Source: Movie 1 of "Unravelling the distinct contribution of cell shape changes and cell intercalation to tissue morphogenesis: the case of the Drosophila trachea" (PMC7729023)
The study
The authors film and stain the dorsal branches of the tracheal system in Drosophila embryos, and use genetic conditions that disturb membrane trafficking or actin regulation to ask how cell shape and cell arrangement relate to the form of the branch.

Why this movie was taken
It appears to be the control (btl > mCherryCAAX; EcadGFP, no mutant transgene) for a companion film of embryos expressing dominant negative Rab5 in the trachea; the file's caption does not state the genotype. It is a single panel showing a dorsal branch in a living embryo. mCherryCAAX (magenta), driven in tracheal cells, marks cell membranes and outlines; E-cadherin-GFP (green) marks adherens junctions and is not limited to the trachea. Frames are projections of confocal z-stacks, aligned afterwards and sometimes recentred, so black edges and jumps of the field can occur. The clock appears to read hh:mm:ss, from 00:01:00 to 01:51:20, with 144 frames, on average about 46 s apart. Scale bar 10 µm.

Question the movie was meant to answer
What happens over time to the cell outlines and the adherens junctions of a dorsal branch?

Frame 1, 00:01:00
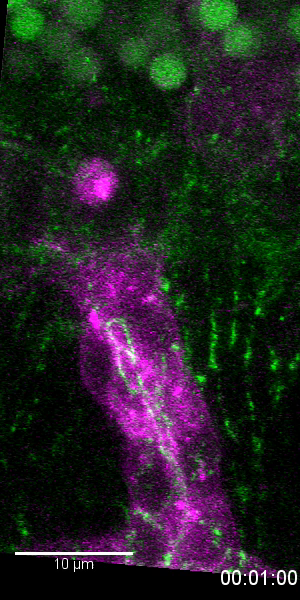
The dorsal branch is a small epithelial tube that grows from the dorsal trunk toward the dorsal midline. From other work, a handful of cells build it without dividing: tip cells respond to the FGF Branchless through the receptor Breathless, extend protrusions and migrate, pulling the stalk cells behind them. Under that tension, stalk cells that start in side-by-side pairs slide into single file, and each wraps around the lumen and seals onto itself. Junctions between neighbours are thereby largely replaced by autocellular junctions, with small intercellular rings left where successive cells meet. E-cadherin turnover, which depends on endocytic trafficking, should influence this remodelling, so this presumed control shows the normal sequence against which Rab5 disruption can be judged.

Here the branch has already left the trunk but is still short and broad, with mCherryCAAX outlining cell bodies that appear to lie partly alongside one another. E-cadherin marks the apical junctions along its core: a narrow, elongated loop just behind the leading cells, continuing as close-set lines toward the base, where junctions diverge. This suggests intercalation is unfinished, though a projection cannot tell which lines are autocellular. The tip cells spread ahead of the loop, with a faint lateral extension that is probably a protrusion. The E-cadherin streaks alongside probably belong to overlying epidermis.

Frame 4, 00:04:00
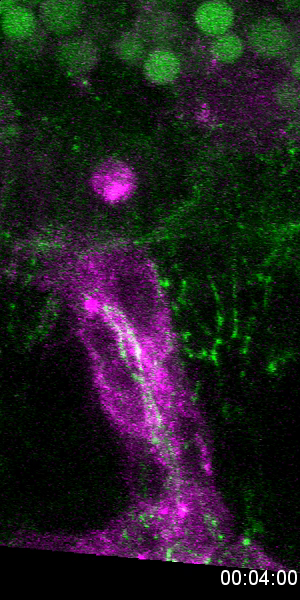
The junctions in the branch's core are being reshaped within minutes as the cells behind the tip are drawn about 1 µm away from the trunk, while the leading margin of the branch makes little clear headway. The E-cadherin loop behind the leading cells first resolves into two linked openings. The front one then closes up by 00:03:00, and by 00:04:00 the contour is mostly two closely apposed lines running toward the tip. The apical surfaces enclosed by these junctions are therefore probably narrowing and lengthening, as expected if pulling from the tip stretches the stalk cells. Rotation of the branch could also make a loop look thinner in projection, so I would not call this a switch from intercellular to autocellular contact.

The cells on either side still overlap along the core, their dim interiors, probably nuclei, now better outlined by mCherryCAAX, so pairing seems to persist. A compact mCherryCAAX accumulation stays beside the front of the junction; it could be folded or trafficked membrane.

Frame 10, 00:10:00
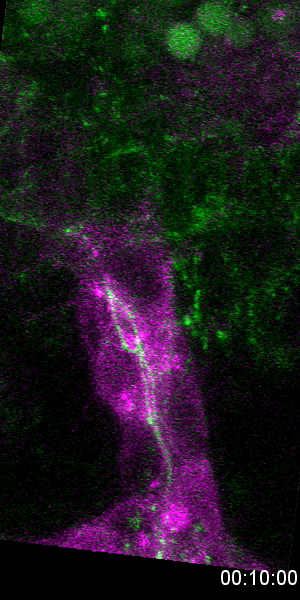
The stalk's apical junctions keep remodelling, but reversibly at the front. The E-cadherin contour behind the leading cells reopens by 00:05:00–00:07:00, narrows at 00:08:00, then opens again into a short, crisp loop by 00:10:00. The closure I described earlier was therefore a fluctuation, or a change of viewing angle, rather than lasting narrowing. Behind the loop, the second opening seen around 00:06:00 has closed to tightly apposed lines, continuing as one thin line toward the base. That would fit apical surfaces narrowing as stalk cells are stretched, and perhaps the start of intercalation, but cell bodies still overlap and I cannot assign autocellular contacts.

The front junctions and the cells around them advance about 1.3 µm from the trunk in six minutes, although the leading margin hardly moves. The branch is therefore already lengthening behind its tip while the junctions open and close. The mCherryCAAX accumulation beside the loop becomes smaller and less intense, while other puncta appear in the stalk and near the base, probably trafficked membrane.

The round mCherry-positive body ahead moves away independently of branch and yolk, so it is not a tip cell; it may be a haemocyte carrying tracheal debris.

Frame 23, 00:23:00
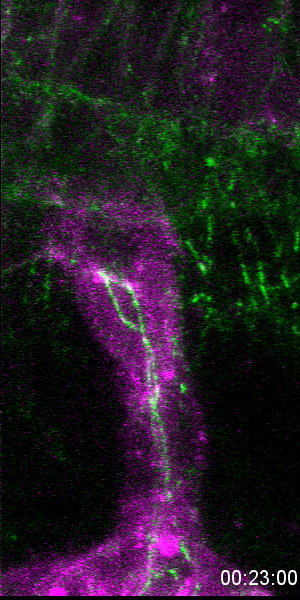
The stalk is now lengthening and thinning more than its leading apical domain. The stretch between the rear of the front E-cadherin loop and the bright mCherryCAAX spot at the base grows by about a quarter, nearly all of it after 00:16:00, while the loop itself does not lengthen. The spot could move on its own, so this is approximate. The cell body bulging from one side of the stalk tapers and lies farther from the base, leaving a slimmer stalk behind it. Probably the tip cells are pulling and stalk cells are sliding past one another. The thin E-cadherin line near the base resolves at 00:22:00–00:23:00 into two close strands, so junctions there still look paired, and nothing yet shows autocellular contact.

The second opening, which I described as closed, reappears as a long narrow contour at 00:19:00 and narrows again by 00:23:00, so that closure was not final. The front loop's rounded end becomes a bright point directed toward the tip's lateral extension, perhaps reflecting local pulling. Fine processes there are probably tip-cell filopodia.

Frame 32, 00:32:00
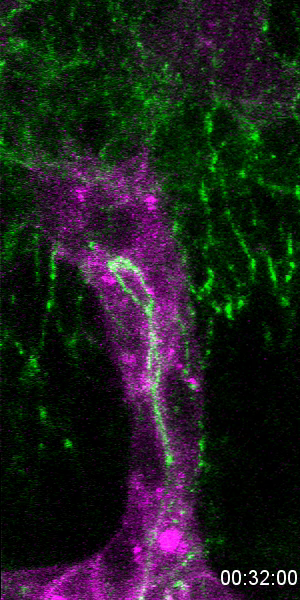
The branch keeps stretching, but only slightly: the front E-cadherin loop moves less than 10% farther from the bright mCherryCAAX spot at the base, mostly after 00:29:00. The extra length lies next to the trunk. There, the E-cadherin-poor stretch below the brighter line grows. That line still shows two strands at 00:26:00, draws together into one sharp line by 00:30:00, and ends abruptly at about constant length. The two junctions have probably come close together rather than being replaced. The lower end may mark a boundary between successive cells, or the point where the junction dips deeper.

The second opening remains as paired lines, widening and narrowing, so the junctions around it have not merged. Its link to the front loop looks broken at 00:26:00–00:27:00 and 00:31:00 but continuous at 00:32:00, which argues against lasting separation. The loop's pointed end has rounded and thickened with E-cadherin by 00:32:00, probably because local pulling eased or changed direction.

Dim regions, probably nuclei, now appear staggered across a slimmer stalk, consistent with intercalation. The epidermal streaks at 00:32:00 probably reflect a change in imaged depth.

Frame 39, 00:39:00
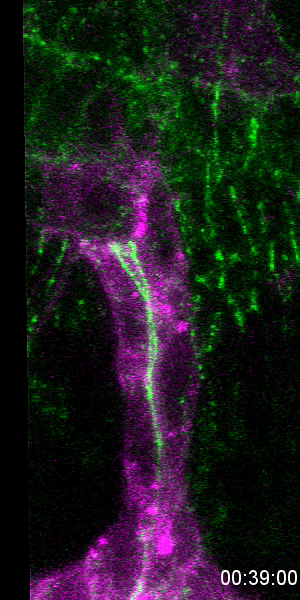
The leading cells are reorganising their apical junctions while the stalk hardly stretches. A faint E-cadherin patch beside the mCherryCAAX spot at the base stays about 25 µm from the front of the junction, with only the E-cadherin-poor stretch lengthening slightly. From 00:33:00 an E-cadherin bar crosses the front loop, enclosing a small compartment ahead of a longer one. The rounded cap then becomes angular, and by 00:38:00–00:39:00 it forms two prongs with weak signal between them. The bar may be a contact separating the apical surfaces of neighbouring cells, newly formed or rotated into view. A mCherryCAAX streak lengthens from one prong toward the tip, perhaps folded membrane along a boundary between the leading cells. Two prongs would fit two tip cells pulling differently, but that is a guess.

The second opening still widens and closes within minutes, and the lower line splits again into two strands at 00:33:00, so paired junctions persist. That line, which I said ended abruptly, now fades gradually toward the base; a thin or deeper continuation is therefore more likely than a clean cell boundary. Fine mCherryCAAX processes at the tip, probably filopodia, suggest it is still exploring.

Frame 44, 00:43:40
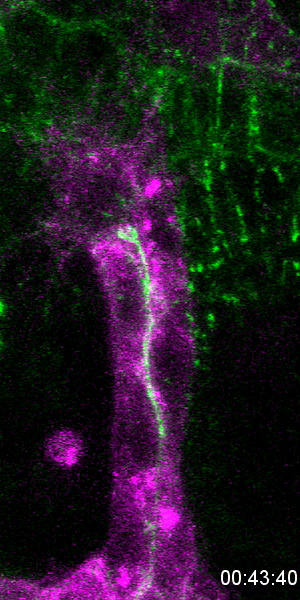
The front junctions are condensing into a small ring while the stalk barely stretches. The two E-cadherin prongs join by 00:40:00 into a closed cap, compact by 00:42:00 and a tiny ring by 00:43:40. One side of the longer compartment behind it fades, leaving mainly one line. This could be apical surface shrinking as contacts are remodelled, perhaps toward an autocellular junction, but the tilted, noisier last view may hide the second side. The stalk's second opening clearly reappears at 00:42:00 before closing, so a single line still cannot be read as completed intercalation.

The mCherryCAAX streak shortens, and its main spot ends up farther ahead of the cap. I suggested a cell boundary, but mobile or trafficked membrane now seems likelier.

The cap gains only 1–2% on the E-cadherin patch at the base. The bright mCherryCAAX spot there shifts about 1.5 µm tipward past that patch, so it moves independently of the junction and is a poor marker of stretch; my earlier lengths from it are approximate. A round mCherry-positive body comes into view beside the lower stalk at 00:42:50, perhaps a haemocyte or debris.

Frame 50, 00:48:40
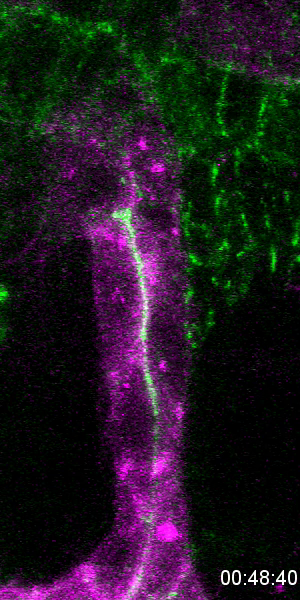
The stalk is still being drawn out, but slowly, with its bright apical junctions straightening rather than lengthening. The front cap gains about 2–3% on the E-cadherin patch near the base, mainly after 00:45:20. The bright E-cadherin line keeps its length and loses its bends, while the faint line linking it to the basal patch becomes easier to follow and lengthens from about 8 to 9 µm. This supports a continuous junction, probably under tension, with stretching concentrated for now in this E-cadherin-poor part. The large mCherryCAAX spot slips back past the patch toward the trunk, confirming that it is mobile.

The tiny front ring becomes a compact node, but two lines behind it are visible from 00:44:30 to 00:47:50, so the side I described as fading was not lost; their merging at 00:48:40 is equally provisional. Ahead, the mCherryCAAX streak elongates by 00:46:10, then breaks into small puncta, favouring trafficked membrane. The round mCherry-positive body drifts along the stalk toward the trunk and leaves view after 00:46:10. Fine lateral processes, probably filopodia, continue to come and go.

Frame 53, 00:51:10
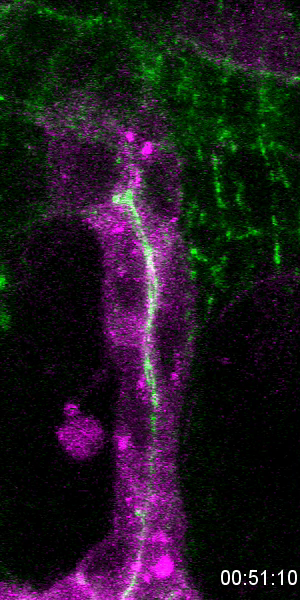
The stalk continues to be pulled out, with the front E-cadherin cap gaining another 5% or so on the basal patch, nearly all by 00:50:20. This time the bright junction takes up the gain, from about 17 to 18 µm, while the faint segment below it holds near 9 µm and the stalk above the patch keeps its width. Stretching is therefore not confined to the E-cadherin-poor part. By 00:51:10 the bright junction shows narrow slits along its length, and the cap opens into a tiny triangle. The single line at 00:48:40 was therefore probably paired junctions lying close together, not proof of autocellular sealing.

Ahead of the cap, mCherryCAAX lies between two dim regions, probably nuclei of two leading cells, so the cell boundary I discounted is plausible again alongside trafficked membrane.

A round mCherry-positive body appears, first blurred, against the lower stalk at 00:49:30, then separates and moves dorsally. A similar body drifted out of view close by a few minutes earlier, so this is probably the same one returning to the imaged depth, rather than a cell newly shed by the stalk. It could be a haemocyte carrying tracheal membrane or a fragment.

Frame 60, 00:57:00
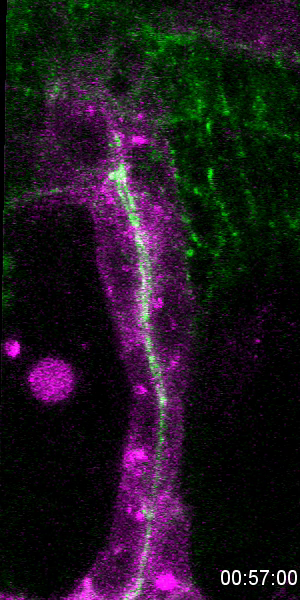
The stalk is stretching again, still mainly along its E-cadherin-rich front part. The front cap gains about 7% on the basal patch, largely by 00:54:30, and nearly all of this is in the bright junction, which reaches about 20 µm, while the faint segment shows almost no net change. The site of stretch has thus moved tipward from the E-cadherin-poor part.

The cell flanking the front stalk flattens, and the stalk narrows most near the bright-to-faint transition, where the junction bends by 00:57:00. There the bright line shows two strands for some 4 µm above the bend, but only one line is seen below it. That is probably where successive cells meet, with intercalation further along below it. Two lines are clear just behind the cap from 00:54:30, so junctions there still appear paired.

Ahead of the cap, weak E-cadherin and mCherryCAAX form a line between the two dim, probably nuclear regions, strengthening the case for a contact between leading cells.

The round mCherry-positive body drifts away and its small satellite detaches by 00:54:30, which fits a shed fragment or a haemocyte; neither can be confirmed.

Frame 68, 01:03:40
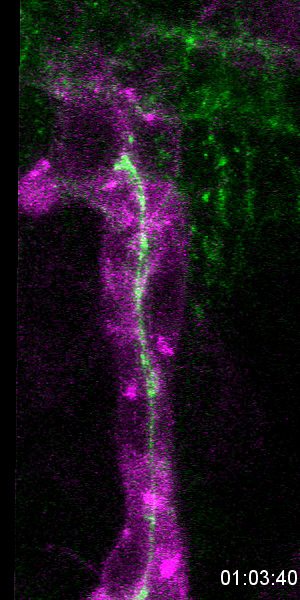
The branch is still being drawn out, though slowly, and its lower stalk is slimming. The front E-cadherin cap gains about 3% on the basal patch, all of it in the faint segment, which lengthens from about 9.5 to 10.7 µm. At the same time the two-stranded stretch just above the bright-to-faint transition shortens from about 4 to 2 µm, leaving a compact, ring-like node. A single line lengthening as the paired stretch above it shrinks fits junctions being zipped into autocellular contact there, though sliding or tilt could look similar. The lower stalk loses about a fifth of its width above the basal patch, while cell bodies still bulge on both sides of the junction near the front. That fits lower cells moving into single file while those nearer the tip remain partly paired, though tension alone could thin the stalk.

Just behind the cap, two E-cadherin lines enclose a slender apical space from 00:57:50 to 01:01:10, then close to nearly one line by 01:03:40. Given earlier reopenings, this is not evidence of autocellular sealing.

The round mCherry-positive body, probably the same one, moves dorsally and reaches the leading cell's lateral process, where it looks elongated. A haemocyte becomes somewhat more plausible, but deformation of a fragment remains possible.

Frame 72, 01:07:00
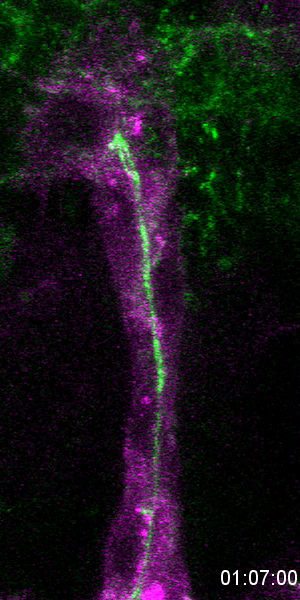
The front stalk is now doing the stretching and slimming that the lower stalk showed before. The E-cadherin cap holds its distance from the basal patch until 01:05:20, then gains about 3–5% by 01:06:10 and little after. Nearly all of this lies in the bright junction, which also loses its curve behind the cap, while the faint segment barely changes. The cell bodies flanking that junction flatten, suggesting that they are being drawn along the branch axis and that intercalation may be spreading toward the tip. The imaged depth seems to change at the same step, however, so part of the gain and slimming could come from tilt.

Two E-cadherin lines reappear behind the cap and are clearest at 01:07:00, so the apical surface there is still bounded by paired junctions. The near-single line at 01:03:40 was again close apposition rather than sealing.

The round mCherry-positive body dims beside the lateral process and is gone by 01:06:10. It probably left the imaged depth, and its identity stays open.

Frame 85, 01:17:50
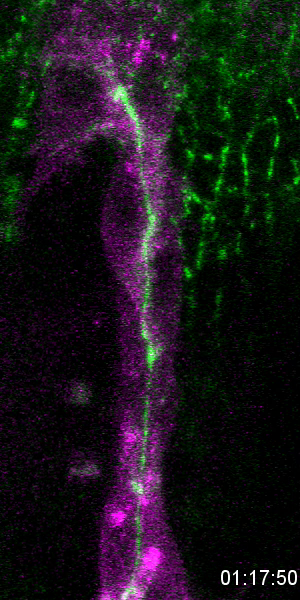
The branch is still being drawn out, and its bright junction is now becoming uneven. The front E-cadherin cap ends about 5–6% farther from the basal patch, jumping by 01:12:50 and partly slipping back before a smaller recovery. Most of the net gain is in the bright junction. From 01:10:20 E-cadherin persists at a thickening beside the flanking cells and later sharpens into a node at the bright-to-faint transition, with thinner line between. These may be intercellular contacts separated by autocellular stretches, but stretching could also thin the signal. A slit reopens just behind the cap at 01:16:10, so junctions there remain paired.

The flanking cell body bulges again, with dim, probably nuclear regions staggered on opposite sides. The flattening I read as intercalation spreading tipward was therefore probably largely tilt or depth.

The leading cell's dim region advances with the cap while its lateral process bends back toward the base. The process probably remains anchored as the cell moves past, though active repositioning is possible.

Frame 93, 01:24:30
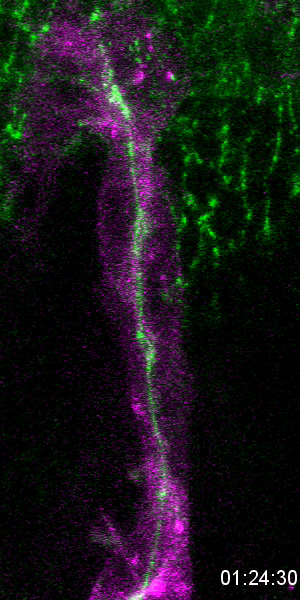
The stalk has nearly stopped stretching, while its junctions resolve into small rings along a thin line. The front E-cadherin cap gains only about 1% on the basal patch, within measurement error. The node at the bright-to-faint transition opens into a tiny loop from 01:20:20, then draws out into a narrow, kinked slit by 01:24:30, and the basal patch shows a similar small ring at 01:22:00–01:23:40. This supports these being intercellular contacts between successive cells, with probably autocellular junction between them, though paired lines could also open locally. The thickening beside the flanking cells becomes more diffuse, so its reading as a contact is weaker.

Ahead of the cap, a thin E-cadherin line becomes clear by 01:23:40, strengthening the case for a contact between leading cells, either lengthening or rotating into view.

The base slims and bows sideways as the trunk-side cell margin recedes, leaving a fine mCherryCAAX process, perhaps a retraction fibre or filopodium. Continued recruitment of trunk-side cell material is plausible, but tilt could contribute.

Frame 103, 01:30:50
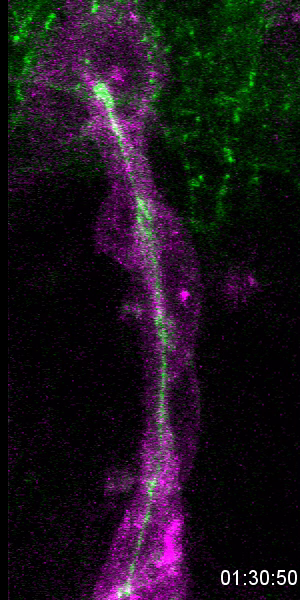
The stalk has stopped lengthening, while its cells become more clearly staggered around a thin junction. The front E-cadherin cap makes no measurable gain on the basal patch, but the thickening beside the flanking cells resolves from 01:28:20 into a slender, two-sided loop with near-single lines above and below it. My weakened reading of that site as an intercellular contact is therefore stronger again, with autocellular junction probable on either side. The lower node instead becomes diffuse.

One flanking cell body contracts beside the loop into a short bulge, leaving slimmer stalk below it, while cell bodies opposite bulge farther down. This fits single-file packing, though tilt may contribute.

The thin contact ahead of the cap fades as epidermal E-cadherin weakens, so depth could explain it. The base fills out again toward the trunk, weakening my suggestion of lasting recruitment there. A round mCherry-positive body and puncta pass the stalk within minutes, possibly a haemocyte or debris.

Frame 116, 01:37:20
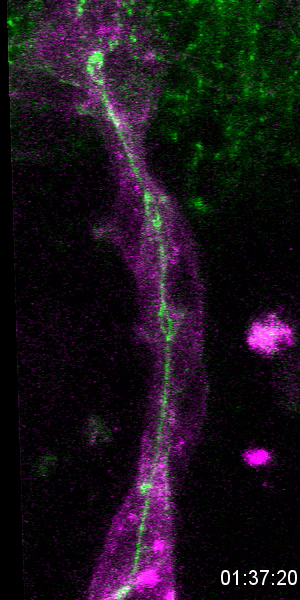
The stalk resumes lengthening, so what I called a stop at 01:30:50 was a pause. The front E-cadherin cap gains about 10% on the basal patch, nearly half of it by 01:32:50. Most of this lies between the cap and the loop beside the flanking cells, with a smaller gain in the lower segment. At the same time the bulging flanking cell flattens and tapers, probably drawn along the branch axis as the tip cells pull, though tilt may contribute.

The junctions now form a repeating pattern. The flanking loop opens into a clear ring, then narrows to a slit, while the diffuse lower node reopens from 01:35:20 and the cap becomes a small ring by 01:37:20. Single thin lines join them. This is the strongest evidence yet for intercellular rings between successive cells, linked by autocellular junctions, although closely apposed lines remain possible.

A round mCherry-positive body brightens beside the stalk while a compact one drifts toward the trunk; a haemocyte and debris remain candidates.

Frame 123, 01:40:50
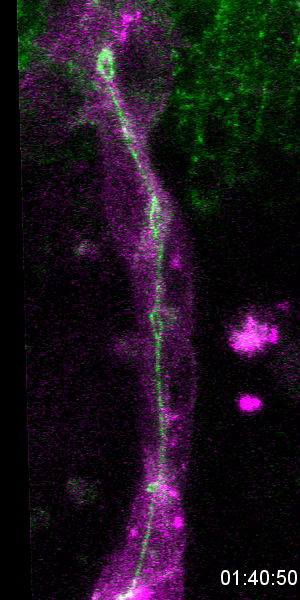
The stalk pauses again, and its cells hold their order while the branch axis straightens. The front E-cadherin cap gains nothing measurable on the basal patch, and spacing between the four junctional sites changes by only a few per cent. The lower junction loses its bow and the cell body on its convex side flattens inward, as expected of a tube under sustained tension, though a slight rotation could do the same.

The cap opens from a compact ring into a clear oval by 01:38:50. The flanking loop widens, then narrows to a slit; the lower node stays a small ring, and the basal patch ends as one. Their stable positions, despite changing apertures, strengthen the case for intercellular contacts between successive cells. Single lines between them remain probably autocellular.

Ahead of the cap, mCherryCAAX builds beside a dim, probably nuclear region, perhaps boundary or trafficked membrane. The compact mCherry-positive body reverses dorsally, while the larger one changes outline, slightly favouring a haemocyte.

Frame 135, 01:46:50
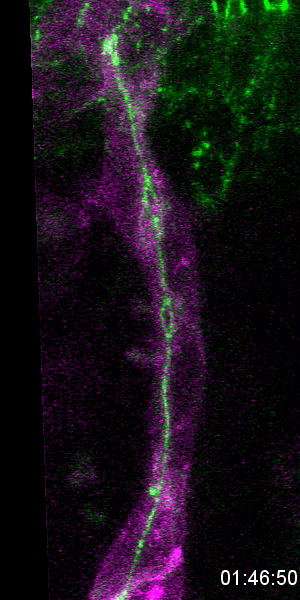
The stalk is lengthening again, so the halt at 01:40:50 was another brief pause. The front E-cadherin cap gains about 5% on the basal patch, gradually rather than in one step. The segments on either side of the lower node account for most of the gain, consistent with tip pulling being transmitted along the whole stalk, although the straightened lower junction regains a slight bow.

The lower node opens into a distinct two-sided ring by 01:43:50 and stays open to 01:46:50, with single thin lines above and below. This persistence strengthens its reading as an intercellular contact between successive cells, joined by probably autocellular junctions. The flanking loop stretches into a slender slit, and the cap narrows and becomes more densely E-cadherin-lined, perhaps as its apical surface tightens or tilts.

Ahead of the cap, the E-cadherin line between leading cells reappears as epidermal signal brightens, so its earlier fading was probably a depth effect. Both mCherry-positive bodies disappear by 01:45:50, leaving their identities open.

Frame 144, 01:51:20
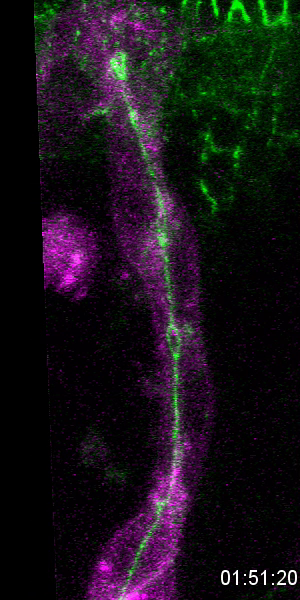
The stalk pauses once more and the movie ends with its junctional pattern in place. The front E-cadherin cap gains nothing measurable on the basal patch; the segment above the lower node holds its length, while the one below shortens a few per cent, within measurement error or tilt.

The lower node stays an open ring throughout, joined above and below by thin single lines, which fits a stable intercellular contact between probably autocellular junctions. The flanking loop opens into a short triangle by 01:48:20–01:48:50, then collapses by 01:51:20 into a line with a bright lower spot, so its aperture is still labile. The cap reopens into an oval, so the tightening I suggested at 01:46:50 was not lasting. Cell bodies remain staggered along the stalk.

A round mCherry-positive body with bright inclusions resolves from diffuse signal beside the flanking cell by 01:48:20 and separates. A haemocyte carrying tracheal material seems plausible, but a shed fragment cannot be excluded.

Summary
The dorsal branch grows from the dorsal trunk toward the midline. Other work shows that FGF-responsive tip cells pull the stalk, whose paired cells slide into single file and exchange intercellular junctions for autocellular ones. At 00:01:00 the branch was short and broad, with overlapping cell bodies around E-cadherin loops. Clear stretching was under way by 00:23:00. The front loop was remodelled into two prongs (00:39:00), then a compact cap, while paired lines behind it repeatedly opened and closed. The lower stalk slimmed by about a fifth around 01:03:40, as a paired stretch above it shortened to a ring-like node. From about 01:17:50 the junction became uneven, and by 01:37:20 it showed small rings joined by thin lines, with cell bodies staggered alongside. Elongation came in steps and pauses, the cap-to-basal-patch distance growing from about 25 µm at 00:32:00 to 39 µm at the end. The E-cadherin-poor part below the lower node doubled, from about 7 to 14.5 µm, while the part above grew by about a third. Tip pulling with intercalation probably explains this, although neither force nor individual cell identity was measured. The movie ended with rings present; the leading cells had reached the edge of the field, so their meeting at the midline could not be judged.

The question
The movie answers this partly. It clearly shows the branch outline lengthening and thinning, and broad loops and paired E-cadherin lines giving way to long thin lines punctuated by small rings (compare 00:01:00, 00:39:00, 00:57:00, 01:30:50 and 01:51:20). The open lower ring from 01:43:50 onward is the best evidence for an intercellular contact. The line below it is the best candidate for an autocellular stretch: I did not see it split into two at any point checked from 00:43:40 to the end. The conversion itself is not resolved: apparent single lines above that node often reopened, especially before 01:10:00, and tilt or depth may hide a second line. mCherryCAAX labels every tracheal cell, so individual outlines remain ambiguous. The movie alone cannot show whether Rab5 is required.

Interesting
First, the probable intercellular rings open and close within minutes while keeping their order, and the lower node stays open longest. Apical contacts may fluctuate under changing tension or actomyosin activity. I am moderately sure of the changes but unsure of the cause. Isotropic 3D imaging with a myosin reporter, plus laser cuts at the tip, would test this.

Second, E-cadherin evens out along the stalk. The faint lower junction has about 0.4 of the signal of the front junction at 00:39:00–00:48:40, nearly 0.9 at 01:30:50 and about the same signal by the end. The lower junction brightens while it lengthens, so dilution by stretching does not explain it; E-cadherin is probably added or redistributed there, as in elongating amnioserosa contacts, which gain total E-cadherin (PMC3817131). The front may dim as paired lines thin out. I have moderate confidence, because depth affects intensity, although mCherryCAAX along the lower junction does not rise with it. Photobleaching recovery and total E-cadherin per cell, measured with and without Rab5 function, would test this.

Third, round mCherry-positive bodies pass or separate from the branch, one with bright inclusions near the end. They may be haemocytes carrying tracheal membrane, or shed fragments. Their presence is clear but their identity is not. A haemocyte marker with a caspase reporter would test this.

